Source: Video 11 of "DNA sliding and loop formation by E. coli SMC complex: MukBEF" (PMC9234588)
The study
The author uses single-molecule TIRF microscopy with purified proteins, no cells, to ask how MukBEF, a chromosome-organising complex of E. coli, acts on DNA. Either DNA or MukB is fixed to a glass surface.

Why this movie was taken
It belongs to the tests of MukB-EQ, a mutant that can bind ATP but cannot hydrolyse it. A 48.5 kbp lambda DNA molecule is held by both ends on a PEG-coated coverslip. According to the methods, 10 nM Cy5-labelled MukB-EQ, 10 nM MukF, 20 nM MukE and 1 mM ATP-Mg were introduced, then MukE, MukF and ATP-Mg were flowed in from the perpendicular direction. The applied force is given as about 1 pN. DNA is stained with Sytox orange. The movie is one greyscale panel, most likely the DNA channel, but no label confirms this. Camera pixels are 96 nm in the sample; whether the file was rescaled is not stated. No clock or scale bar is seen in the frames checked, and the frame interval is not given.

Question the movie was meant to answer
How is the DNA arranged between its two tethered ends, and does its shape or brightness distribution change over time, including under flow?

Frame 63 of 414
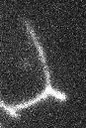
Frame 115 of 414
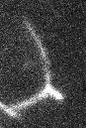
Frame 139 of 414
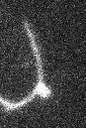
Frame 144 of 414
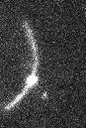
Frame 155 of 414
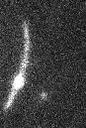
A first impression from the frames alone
The open Y geometry suggests that DNA is not sliding freely through the base. Seen: in the extended state the arms and branch meet at wide angles, each roughly 110 to 130 degrees by eye (63, 95, 130, 213, 248). Inference: if the junction bears no outside force, these angles need three roughly equal total pulls. A frictionless ring holding a two-strand loop would pass the full arm tension into each loop strand, so the branch would pull twice as hard as one arm and the arms would have to fold together. The wide Y, lasting many frames, therefore implies a tension step at the base, meaning friction or a clamp. This adds a geometric test to the argument from persistence. It does not identify MukB-EQ as the holder and assumes a nearly planar geometry with little drag on the base.

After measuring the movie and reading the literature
Wide Y suggests the DNA loop is gripped
When flow pulls a small loop out of one tethered DNA molecule, the angles at its base stay wide, which, if the branch is a flat two-strand loop, means each loop strand is pulled only about 0.35-0.5 times as hard as the arms, so the DNA is not sliding freely through the base.

Limits first: whether the branch is one two-strand loop, whether the junction is flat, and which protein sits at its base cannot be tested in this one DNA channel, and no sliding-ring or covalent-loop control exists among the movies opened.

Flow pushes a tethered DNA molecule sideways and its bulb opens into a short branch, making a Y. The first reader argued that the Y is too wide for a freely sliding ring.

The wide Y is real. All 88 extended averages show it, 64 of 64 in the reader's frames. Best angles are about 130-138° between arms, 98-106° between lower arm and branch, and 120-124° between branch and upper arm. The stated 110-130° for all three is met in only 4 of 64. Synthetic Ys show 10-13° bias, but a folded Y would have been recognised.

If the branch is a flat two-strand loop, each strand carries about 0.35-0.5 of the arm tension, below both arms in 88 of 88 averages. A frictionless ring requires equality. Drag on the base would push with the branch and enlarge the step, so it does not refute the argument as the reader feared. A base stuck to glass would, but the base moves up to 5.7 px and returns when flow ends.

Some results go against a simple clamp. The branch lengthens within flow, and in cycle 2 its brightness rises about 40%. Since the junction moves downstream at the same time, I read this as stretching, but slow slip is possible. The check that branch drag alone explains the angles is also fragile: 31-93 px of arm DNA needed, 31-49 available. Friction, wrapping, clamp and tangle are not separated.

The protein label is probably wrong. Caption order and Fig 3B point to wild-type MukBEF with ATP (Video S9); the EQ loop is mmc13. There the arms also stay apart, as a lopsided T.

The paper already says the loop does not grow and may be held by MukF dimers. Cohesin bridges in cis resist far larger forces, and a MukBEF structure contains a DNA clamp. I found no junction-angle analysis in print. What is left is a modest estimate from one molecule: the base does not slide freely, with a rough tension step. Persistence alone already implied the first part.

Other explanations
1. Static friction or DNA wrapped round protein (drawn in Fig 5B). A tension ratio of about 2-3 could come from wrapping. Not separable from a clamp. About 0.2, within "not freely sliding".

2. Knot, tangle or several bridges in a multi-MukB bulb. For: branch is 2.4x as bright as the upper arm, 1.5x the lower. Against: opens cleanly twice. About 0.2, also within "not freely sliding".

3. Branch not a loop, or strongly three-dimensional junction. Removes the two-strand argument. For: lower arm is 1.6x brighter than upper, so height may differ. About 0.12; untestable here.

4. Slow slip with friction: the branch lengthens within flow. About 0.15; compatible with a tension step but not with a rigid clamp.

5. Freely sliding ring with downstream drag on the base. Against: strand = arm tension still required; not met in 88 of 88. Under 0.05.

6. Base stuck to glass or to the fixed spot at (44,96). Against: base moves up to 5.7 px and returns when flow stops. About 0.05.

7. Fit or display artefact. Errors of 10-15° are real, but a folded Y would be recognised. Under 0.03.

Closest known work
Nearest: PMC9234588 (source, opened): the same molecule in Fig 3B, stable non-growing loop, MukF dimer proposed. Left as new: the angle and curvature force estimate on one molecule.

PMC6881171 (opened at passages): cohesin "permanent" bridges in cis survive repeated stretching, while bridges in trans slide. Same question, controlled, far higher force, other SMC.

PMC8669397 (opened at passages): MukBEF structure with one DNA threaded through the ring and a second clamped by MukF, MukE and heads. A possible clamp; no mechanics.

PMC10132971 (opened at passages): Smc5/6 loops on doubly tethered lambda DNA in perpendicular flow, flank tension from DNA extension. Same geometry; ATP-driven loops, no angles, no loops with EQ.

PMC9122525 (abstract only): simulated SMC loop capture under tension.

Search for junction-angle force balance in DNA loops found no match; one search, open papers only.

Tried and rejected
- 12 px rigid fit: poor overlay; one of its 88 averages gives a lower-arm strand ratio above 1 (maximum 1.37), before frame 60 or between cycles' full extension.
- Arm traces with the fixed spot left in were biased; spot subtracted.
- Equal curvature in both arms (0.019/0.018) is fragile: 0.019/0.011 without the lower-arm points nearest the spot; 0.015/0.022 and 0.027/0.016 for flow at -25° and -38°.
- "The branch's own drag is enough, so no hidden force on the base": withdrawn as a firm claim, because the need ranges 31-93 px against 31-49 available. Extra downstream drag on the base would not rescue free sliding.
- Bulb brightness as a leak test: weak, saturated.
- mmc13 as a second angle measurement: bulb hides the junction.
- No duplicate frames.

